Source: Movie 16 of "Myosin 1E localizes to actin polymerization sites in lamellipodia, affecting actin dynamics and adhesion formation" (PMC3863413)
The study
The authors film cultured cells as they spread, and ask where Myosin 1 motor proteins go in lamellipodia (the thin, flat sheets at the cell edge) and what they do there. They use tagged and truncated proteins, siRNA knockdown and a drug, pentachloropseudilin (PCIP), described as inhibiting all Myosin 1 isoforms.

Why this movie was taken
It is the drug addition and washout test. RPTP cells (RPTPα+/+ mouse embryonic fibroblasts) were allowed to spread; PCIP was added at 20 min and washed out at 130 min. The methods give a final drug concentration of 10 µM (printed '10 µm'). Two panels side by side, apparently one for each of the two cells mentioned in the caption; no untreated control is mentioned. Greyscale transmitted light, apparently phase contrast, with no fluorescent marker. One frame per minute, with the clock printed at top left, 0 to 180 min. Scale bar 5 µm. The coating of the surface is not stated for this movie.

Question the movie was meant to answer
Do the cell edge and the spread area differ before the drug, while it is present and after washout, and if so how?

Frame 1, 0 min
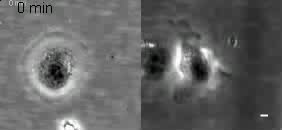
These are mouse embryonic fibroblasts settling onto a surface. In such cells, integrins grip the substrate, and actin polymerising against the front membrane, largely through Arp2/3, pushes out a thin lamellipodium, while myosin II pulls the network rearward. Class I myosins are single-headed motors whose tails bind membrane lipids, so they can link the plasma membrane to this actin; Myosin 1E also has an SH3 domain for binding partner proteins. PCIP, due at 20 min, should block the motor activity of the whole class. The test is whether the edge can advance and hold its area without it, and whether it recovers after washout; no single isoform can be singled out.

The left-panel cell is drug-free and probably already spreading: its thick, granular body, with a dense region that may include the nucleus, sits within a smooth, organelle-poor zone bounded by a faint arc. That zone is probably lamellipodium, although the phase halo overlaps it and hides the true edge. The right-panel cell looks thicker, with strong bright borders, a thin process on one side and a neighbour close by, so its outline is less certain. One frame cannot show whether either edge is advancing, so the minutes before 20 serve as each cell's own baseline.

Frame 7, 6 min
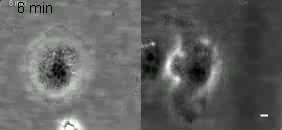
Both cells are still spreading and flattening without drug, the right one much more visibly. Its body broadens and rounds out, and the border facing its neighbour bulges outward. The strong halo on the opposite side gives way to a softer rim, as expected if a thick, steep margin is thinning. Below the body, a dark, irregular front moves outward through the interval by roughly 10 µm, or 1–2 µm per minute. That pace fits lamellipodial advance powered by actin polymerisation, and the dark folds are probably ruffles where the sheet lifts off the substrate. The thin process is gone by about 2 min, either retracted or absorbed by the advancing margin, so it was not a stable extension.

The left cell changes less: its halo weakens and its granular body widens slightly, consistent with gradual thinning, though a focus drift could also dim the halo. Its outer edge is too faint to establish a clear gain in area. The pre-drug baseline is therefore active spreading, uneven between the two cells.

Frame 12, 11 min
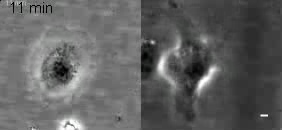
Both cells keep spreading without drug, but the right one is changing from even spreading to a polarised shape. Its front on the side away from the lower extension moves out by 10 µm or more, much of it at 8–10 min, until it reaches the limit of view, its dark leading fold probably a ruffle. The lower front has stalled, and the sheet behind it narrows into a stalk. The flank between them becomes a sharp, brighter, concave edge, probably where myosin II tension bows the margin inward between adhesions; further up that side, the bright rim fades, as if the margin there were thinning. The bright border facing the neighbour shifts steadily by about 5 µm. Its steep side now begins to lie against the neighbour's body instead of this cell's, so the neighbour drawing back may explain the shift at least as well as this cell bulging. This matters for the test, because narrowing and local edge stalling already occur before PCIP.

The left cell stays rounded. Its granular body becomes slightly more compact while the smooth zone around it looks wider, which suggests organelles staying central as a thin lamella expands, though its outer limit remains faint.

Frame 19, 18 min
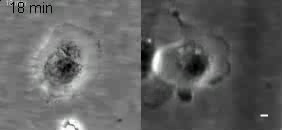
The right cell abandons its two-ended shape and redirects spreading to its flank, still without drug. Its lower extension withdraws by about 12 µm, nearly all by 16 min, leaving a short, thick, dark stub. The opposite front collapses after about 14 min into a thin strand with a dark knob, probably a retraction fibre held by a remaining adhesion. So the polarity noted at 11 min was transient. As both ends give way, the concave flank loses its sharp rim and a new sheet spreads from it, edged by a dark, ruffle-like arc from about 14 min. Released end-to-end tension, or membrane and actin freed by retraction, could favour this switch, but the movie cannot separate them.

The left cell stays round; its edge becomes easier to trace, with small folds and fine radial lines at the margin, suggesting modest spreading, though focus may contribute. Ruffling, retraction and large-scale collapse therefore belong to the baseline and cannot alone indicate PCIP action.

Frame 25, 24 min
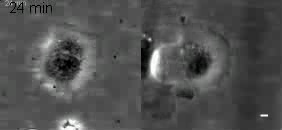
The right cell keeps its spread area through the first four minutes of PCIP, but its edge becomes quieter. The exchange itself, at 20–21 min, went unrecorded; when the cell reappears, the new flank sheet reaches about as far outward and its upper shoulder has advanced slightly, by roughly 3 µm at 24 min. The folded margin and dark lower ruffle have been replaced by a faint, smooth arc by 22 min. Losing class I motor links between membrane and actin could reduce ruffling, but the sheet may simply be settling onto the substrate. The knob on the strand draws in about 6 µm by 24 min, as expected if a lingering adhesion slips or releases, and the lower stub flattens. Both continue the earlier end collapse, so neither needs the drug. Beside it, a thin sheet that probably belongs to the neighbour keeps spreading below, another sign that protrusion has not stopped.

The left cell stays round. Its granular body looks denser and its outer margin fades, which could mean early thickening or edge withdrawal. Drifting debris, probably stirred up by drug addition, and changed brightness and focus make that edge unreliable, so retraction is not established.

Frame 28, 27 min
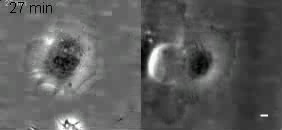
Seven minutes into PCIP, both cells still hold broad sheets, and the right cell is gaining a little ground. Its upper flank moves out by about 2 µm while the rest of the flank gains 1 µm at most; a fainter line further out appears abruptly as the image changes and is not a reliable edge. The lower stub fades over 25–26 min and the knob on the opposite strand disperses, so the last thick remnants of the old ends are flattening or being absorbed. The sheet below, probably the neighbour's, spreads faster, by about 7 µm since 22 min. Actin-driven protrusion therefore continues, either because it does not need class I motor activity or because inhibition is not yet complete. The pale area between the two cells widens by 1–2 µm. Its bright rim is steep against the neighbour's body and fades inward, so it is probably a gap left as that body draws back. Granules above the right cell's dense body line up into short radial streaks, perhaps organelles moving along microtubules into the thinned region.

The left cell's wide outer margin is visible again from 26 min, with curved folds along one side by 27 min. This weakens my earlier suggestion of edge withdrawal and shows that folding, probably ruffling, persists in the drug, although a brightness jump at 27 min exaggerates the contrast.

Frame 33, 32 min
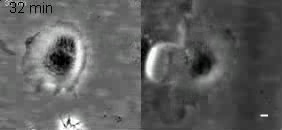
The left cell begins to lose ground on one flank, 7–12 min into PCIP. The folds seen there at 27 min sweep toward the cell body by about 6–7 µm, at a steady pace of a little over 1 µm per minute, and end as a dark, curved margin. The granular body draws in from the same side and darkens, while the bright halo beside it sharpens, as expected if the cell thickens there. Myosin II contraction is probably outpacing protrusion. Weakened membrane–actin linkage could favour this, but the baseline also included retraction. The opposite margin holds its position and raises a thick dark fold from 29 min, so ruffling persists and the withdrawal is one-sided.

The right cell largely keeps its area, with its flank advance almost stalled apart from a few micrometres at the upper shoulder. The gap toward the neighbour widens by 1–2 µm as the neighbour's thick body draws back, and the bright border along this cell's upper concave edge strengthens, perhaps because the margin is thicker or under more tension. Dark folds appear from 28 min at the tips of two sheets that reach past the gap above and below. These sheets run back into the neighbour and are probably its own, so that cell too still protrudes and folds its edge.

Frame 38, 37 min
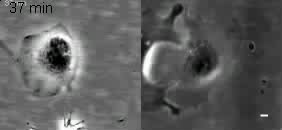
The left cell is moving its mass away from the withdrawing flank, 12–17 min into PCIP. That margin comes in another 4–5 µm, and the granular body shifts about 3–4 µm the same way and looks denser, with the halo now wrapping more of it, as expected if the cell centre is thickening. The opposite margin roughly holds and the lower edge gains perhaps 2–3 µm. A long, thin fold rises along the lower margin at 34 min and breaks up within a minute or two. Actin-driven ruffling and local protrusion therefore persist, so the cell is redistributing its area, probably under myosin II tension, more than collapsing.

Beside the right cell, the neighbour's two sheets stop spreading and condense. Their tips thicken into dark, knobbed ridges by 37 min, above and below the gap, probably as folded or retracting edges, and the gap itself widens by another 1–2 µm. The right cell is quieter: it keeps its own thin lower sheet, which is separate from the lower ridge, and its flank edge is too faint to follow. Similar remodelling preceded the drug.

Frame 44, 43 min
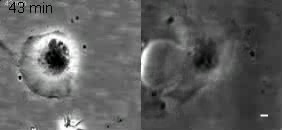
Both cells in the right panel are now losing ground, 17–23 min into PCIP. The neighbour's upper and lower tips each draw in by about 10 µm toward its body, the upper mostly by 39–40 min, which favours retracting sheet over stable folds among the options I gave at 37 min. The right cell's own lower sheet follows: from about 40 min a diagonal, slightly concave margin appears below the flank and sweeps roughly 5–7 µm toward the body, probably as adhesions release and myosin II pulls the sheet in. The gap between the cells keeps widening until its far edge reaches the limit of view. Withdrawal at several places at once fits weakened membrane–actin linkage, but similar end collapse occurred before the drug.

The left cell withdraws its upper corner by 4–5 µm, mostly at 39–41 min, while its opposite flank gains 1–2 µm. Its folded lower margin becomes a smooth, continuous dark rim from 41 min, which suggests less ruffling and perhaps an edge under tension. Its central body stays compact, with no overall collapse.

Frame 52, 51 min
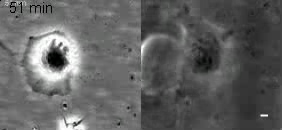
The left cell is rounding up at its centre while its margin slowly gives way, 23–31 min into PCIP. Its granular body condenses and darkens, and the halo thickens around nearly all of it, as expected if cell mass is piling up there. The lower margin and the flank opposite the earlier withdrawal each come in by about 2 µm. The smooth rim becomes scalloped, and the upper margin runs taut from a dark corner, so myosin II is probably pulling between remaining adhesions while protrusion fails to refill the edge. The area loss is gradual.

The right cell's diagonal margin shrinks to a faint remnant, mostly by 48 min, and a dark knob forms at its upper flank from 46 min beside bright, concave edges. Yet its granules spread apart, so it is not rounding up. A faint seam now marks its border with the widening gap. Below the gap the neighbour spreads again, sending a thin, round-edged sheet outward by roughly 10 µm, so lamellipodial protrusion is still possible half an hour into the drug.

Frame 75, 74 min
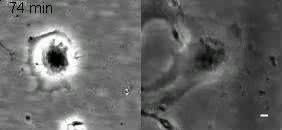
The left cell is still losing spread area, slowly, 31–54 min into PCIP. Its free flank and lower margin retreat by roughly 3 µm, the lower edge becoming more scalloped, while the upper dark corner stays put and keeps its taut edge, probably a persistent adhesion resisting myosin II tension. The thick, bright-haloed centre stays rounded up. Pale lobes linger outside the receding margin from about 66 min, perhaps thin residual membrane or blebs. With no large ruffle refilling the edge, protrusion seems outmatched, which fits inhibited class I motors but does not prove it.

The right cell replaces its diffuse lower sheet with a taut, concave margin. A bright rim under the body sharpens at 59–66 min, then joins a long tapered tail by 70–74 min, as if tension is pulling the sheet in between attached ends. The neighbour withdraws more strongly. Its lower sheet contracts into a thick, dark strand by 60–66 min, and its upper margin retreats about 10 µm, enlarging the gap between the cells. A tapered dark process from that margin reaches the right cell at 66–70 min, then draws away as a knob by 74 min, probably because a cell–cell or substrate attachment let go. Loss of area is therefore shared by all three cells in view.

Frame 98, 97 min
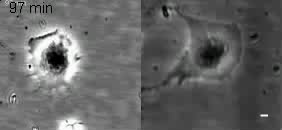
The right cell loses its long tail and pulls into a compact, smooth-edged shape, 54–77 min into PCIP. The tail draws in by roughly 15 µm by 78 min and becomes a dark knob at the cell's lower corner, probably because its adhesion released under myosin II tension. The lower margin then straightens into a taut, bright-rimmed edge. From about 89 min the granules gather tightly again, reversing the dispersal seen at 51 min and suggesting central thickening. Yet the outer flank holds as a smooth arc, so loss of area is selective. The neighbour's thick margins leave almost the whole view, its upper knob drawing about 20 µm away, and a wide, featureless gap opens beside the right cell. That cell's exposed edge becomes a smooth concave arc, crossed by only a thin strand below, as expected of a margin stretched between two remaining attachments.

The left cell's lower scalloped margin breaks into faint pale lobes after about 86 min, while the upper edge stays anchored as a thick, dark bar. Its halo thins on the lower side, perhaps through local flattening or focus change, so uniform rounding no longer fits. Neither cell shows a large new ruffling sheet.

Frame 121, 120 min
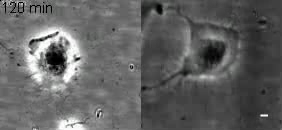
The drug-treated cells settle into a slow, contracted state, 77–100 min into PCIP. The right cell's outer flank, which had held at 97 min, now gives way: its smooth arc comes in by about 1–2 µm and turns beaded, its upper corner drops about 2–3 µm, and its lower corner rounds off, mostly after 105 min. The knobbed folds at its lower corner smooth into one taut, tapering strand that crosses the gap by about 112 min, probably as myosin II tension straightens the cell between remaining adhesions. Its edge facing the gap stays a smooth, concave arc. The neighbour does not spread back into the gap, with only a thick, dark knob and a curved margin left at the far corner of the view.

The left cell hardly changes. Its dark upper bar and side stub persist, probably as anchored edge, while the halo on its lower flank brightens and becomes radially streaked, suggesting steepening between retraction fibres and weakening my idea of local flattening there. Neither cell raises a refilling sheet, making this a steady reference for washout, though long-term decline without drug remains untested.

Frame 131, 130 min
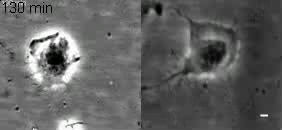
Both cells hold their contracted state through the last ten minutes of PCIP, so area loss has nearly run its course and adhesion and tension seem close to balance. The left cell keeps its anchored upper bar and side stub in place. From about 127 min a fine dark line joins the stub to the granular body across the halo, perhaps a taut fold or cytoskeletal strand running to a lasting adhesion. Its lower pale lobe sharpens slightly without advancing.

The right cell's outer flank resolves into two parallel bright arcs by 127–130 min, and its upper corner draws in by 1 µm or so, as if the thicker margin is easing back and leaving a thin residual rim. The strand across the gap fades slightly and stays in place. The rim along the concave edge is unchanged except for a spot near the strand's base, which brightens, perhaps because the cell is thickening there. Neither cell raises a ruffling sheet. Washout is due at this moment, so any renewed ruffling or gain in area can be judged against these nearly static edges.

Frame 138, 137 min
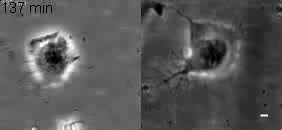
Seven minutes after the scheduled washout, neither cell has clearly resumed spreading, so recovery is at most just beginning. The first six of those minutes, 131–136 min, went unrecorded, so the exchange may have finished only shortly before. PCIP must leave the cells and the motors before membrane–actin linkage is restored, and the contracted cells may also need new adhesions.

The left cell's granular body extends about 2 µm toward one flank and its halo narrows, which could mean the thick centre is starting to relax and flatten. However, contrast and focus also change across the break, and the outer margin does not advance. The upper bar and side stub stay in place, so the anchors outlast the drug.

The right cell keeps its area too: its outer flank becomes more diffuse without moving out measurably, and its lower rim stays taut. The clearest activity is at its lower corner, where the strand sprouts fine branches and short spikes point into the gap. They could be filopodia or small folds at an edge that is becoming active again, but retraction fibres left by a withdrawing edge, some already faintly visible before the break, could look similar.

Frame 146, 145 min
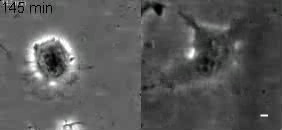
Both cells begin to protrude again 11–15 min after scheduled washout, and within 5–9 min of the first image that follows the unrecorded exchange, the right one first. Its taut lower rim dissolves from 141 min and a dark, folded front replaces the branched strand at 142 min. By 145 min a thin sheet has spread about 5–8 µm below the old rim and out along the strand into the gap, while the outer flank's halo breaks up and the granules disperse, as expected if the thick body is flattening. The upper edge stays taut.

The left cell trades old anchors for new protrusion. Its upper bar draws in by about 4 µm and its side stub by 2–3 µm, mostly after 142 min, probably as adhesions release, while a mottled, irregular sheet emerges below from 144 min. Its centre remains bright-haloed and compact, so my suggestion at 137 min that it was relaxing looks premature.

Actin polymerisation probably drives both sheets. The timing fits recovery of class I motors, though fresh medium could also stimulate ruffling.

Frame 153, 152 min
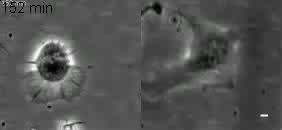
The left cell is consolidating its recovery into one broad, thin lamella, 15–22 min after scheduled washout. Its lower halo vanishes by 147–148 min, as expected if the steep side flattens into the sheet, which now fans out smoothly. The outer edge gains about 2–3 µm below by 148 min and perhaps 3–4 µm on one flank, then stops, so much of the later change is thinning and filling in. Radial lines appear on that flank from 150 min and across more of the fan by 152 min, probably actin bundles or folds. The body rounds off its old upper corner and shifts about 3 µm toward the sheet, while the opposite side stays steep, with a persistent side fibre. Spreading is thus polarised.

The right cell keeps its new lower sheet and widens it along the old strand into the gap; a dark, straight fold, probably a ruffle, emerges along its outer part from about 150 min. Its granules extend toward this sheet, although changed contrast at 152 min sharpens these edges. Both responses fit restored class I motor activity without excluding a medium effect.

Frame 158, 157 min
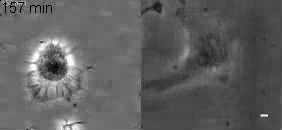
The left cell strengthens the internal structure of its recovered lamella without gaining measurable area, 22–27 min after scheduled washout. Dark radial ribs become denser and more regular across the fan, while its lower limit holds. They are probably actin bundles or membrane folds spanning from the thick centre to the margin. From 155–156 min similar spokes interrupt the smooth halo on both upper flanks, and the granular body tapers upward, so the steep side may be starting to spread too, or simply pulling on retraction fibres.

The right cell keeps remodelling. Its straight lower fold shortens to a small knob, the tip drawing in about 6 µm, mostly after 153 min, which suggests a collapsing ruffle or local sheet retraction. Its taut upper edge fades by 154 min and the granules look looser, consistent with relaxation and flattening, though lost contrast or focus could mimic both. Recovery therefore includes local withdrawal as well as protrusion, as the drug-free baseline did.

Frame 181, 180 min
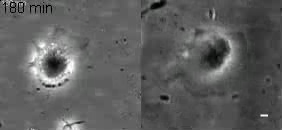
Late recovery redistributes spreading instead of steadily enlarging both cells, 27–50 min after scheduled washout. In the left cell, the lower fan's ribs condense after 161 min into a thick, dark fringe, then by 172 min a beaded arc. This arc draws about 8–9 µm toward the body, as expected for a folded edge pulled in by actin flow and myosin II, although a very thin sheet could persist outside it. Meanwhile spikes and faint patches extend from the upper side and its halo breaks up, so protrusion probably shifts there.

The right cell pulls in its extensions without the drug. Its lower strand, which ran out of view at 165 min, draws in by at least 15 µm to a knob by 172 min and then disperses, and a dark upper corner comes in by a similar distance at 169–178 min. The bright rim of its gap-facing edge breaks up, and its granules compact into a rounded body with a bright outer rim by 176–180 min, suggesting thickening. Granule contrast had already returned by 161 min, so my relaxation reading at 157 min was probably focus. A faint folded arc below at 180 min suggests a remaining or new lamella. Regained protrusion fits drug reversal; lasting area recovery is not shown, and these withdrawals again show that retraction alone does not mark PCIP.

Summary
These fibroblasts spread when actin polymerisation pushes thin lamellipodia outward and adhesions hold the gain, while myosin II probably pulls the sheet back. Class I myosins can link membrane to actin, and PCIP should block that link; in other work it inhibits class I myosins at 1–5.6 µM and the other classes tested only above 90 µM [PMC5498032]. Before the drug (0–20 min) both cells flattened, and the right cell ruffled, advanced at about 1–2 µm per minute, retracted its ends and spread from its flank. Broad sheets and folds persisted at 27 min in PCIP. The left cell then withdrew one flank by 32 min, and by 51 min had a thick, haloed centre within a shrinking, scalloped margin. The right cell lost its lower sheet at 40–48 min and its tail by 78 min, and was compact with taut edges by 97 min. Its neighbour also withdrew, leaving a wide gap. The two main cells were nearly static at 120–130 min. Protrusion resumed at 141–145 min, 11–15 min after scheduled washout (131–136 min is unrecorded), and the left cell built a ribbed lamella by 152–157 min. By 180 min this had condensed into a beaded arc as activity probably moved to its upper side, while the right cell had pulled in its extensions and thickened again above a faint folded arc.

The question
Partly answered. Before PCIP, edges ruffled, advanced and sometimes collapsed. In the drug, ruffling and local protrusion continued at first, then edges became taut or scalloped and area fell gradually, most clearly in the left cell (compare 27, 51 and 137 min). After washout, both cells protruded again (145–157 min), but 180 min does not show lasting area recovery. The sequence fits reversible loss of class I myosin activity. Weaker adhesion is one possible route: in the study's companion movie, paxillin patches look small and round in PCIP but elongated in the DMSO control. Cause is not established here: there are two main cells, no untreated control, retraction also occurred before PCIP and late after washout, fresh medium could stimulate ruffling, and faint edges and focus changes limit area measurement. Nothing here singles out Myosin 1E.

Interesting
1. The right cell's neighbour was not simply frozen by PCIP. Its sheets advanced until about 36 min, collapsed at 37–43 min, spread again at 44–51 min and withdrew by 60–86 min as the gap widened. Protrusion may survive class I inhibition while its gains fail to last. Confidence is moderate, because thin sheets overlap there and the cell leaves the view. Membrane and paxillin labels in PCIP- and DMSO-treated cells could test whether new sheets form but lack stable adhesions.

2. The left cell's upper dark edge crept in only about 3 µm from 51 to 137 min, then drew in faster after 142 min as a new sheet emerged below. Renewed protrusion may accompany adhesion turnover. The timing is clear, but an adhesion there is a guess. Paxillin imaging during washout, with a medium-exchange control, could test it.

3. The left cell's radial ribs (150–157 min) gave way to a beaded arc by 172–180 min. Actin flow and myosin II may gather bundles or folds into an arc. Confidence is low to moderate, since residual folds or fibres could look similar. Live actin and myosin II imaging, with blebbistatin, could distinguish these.

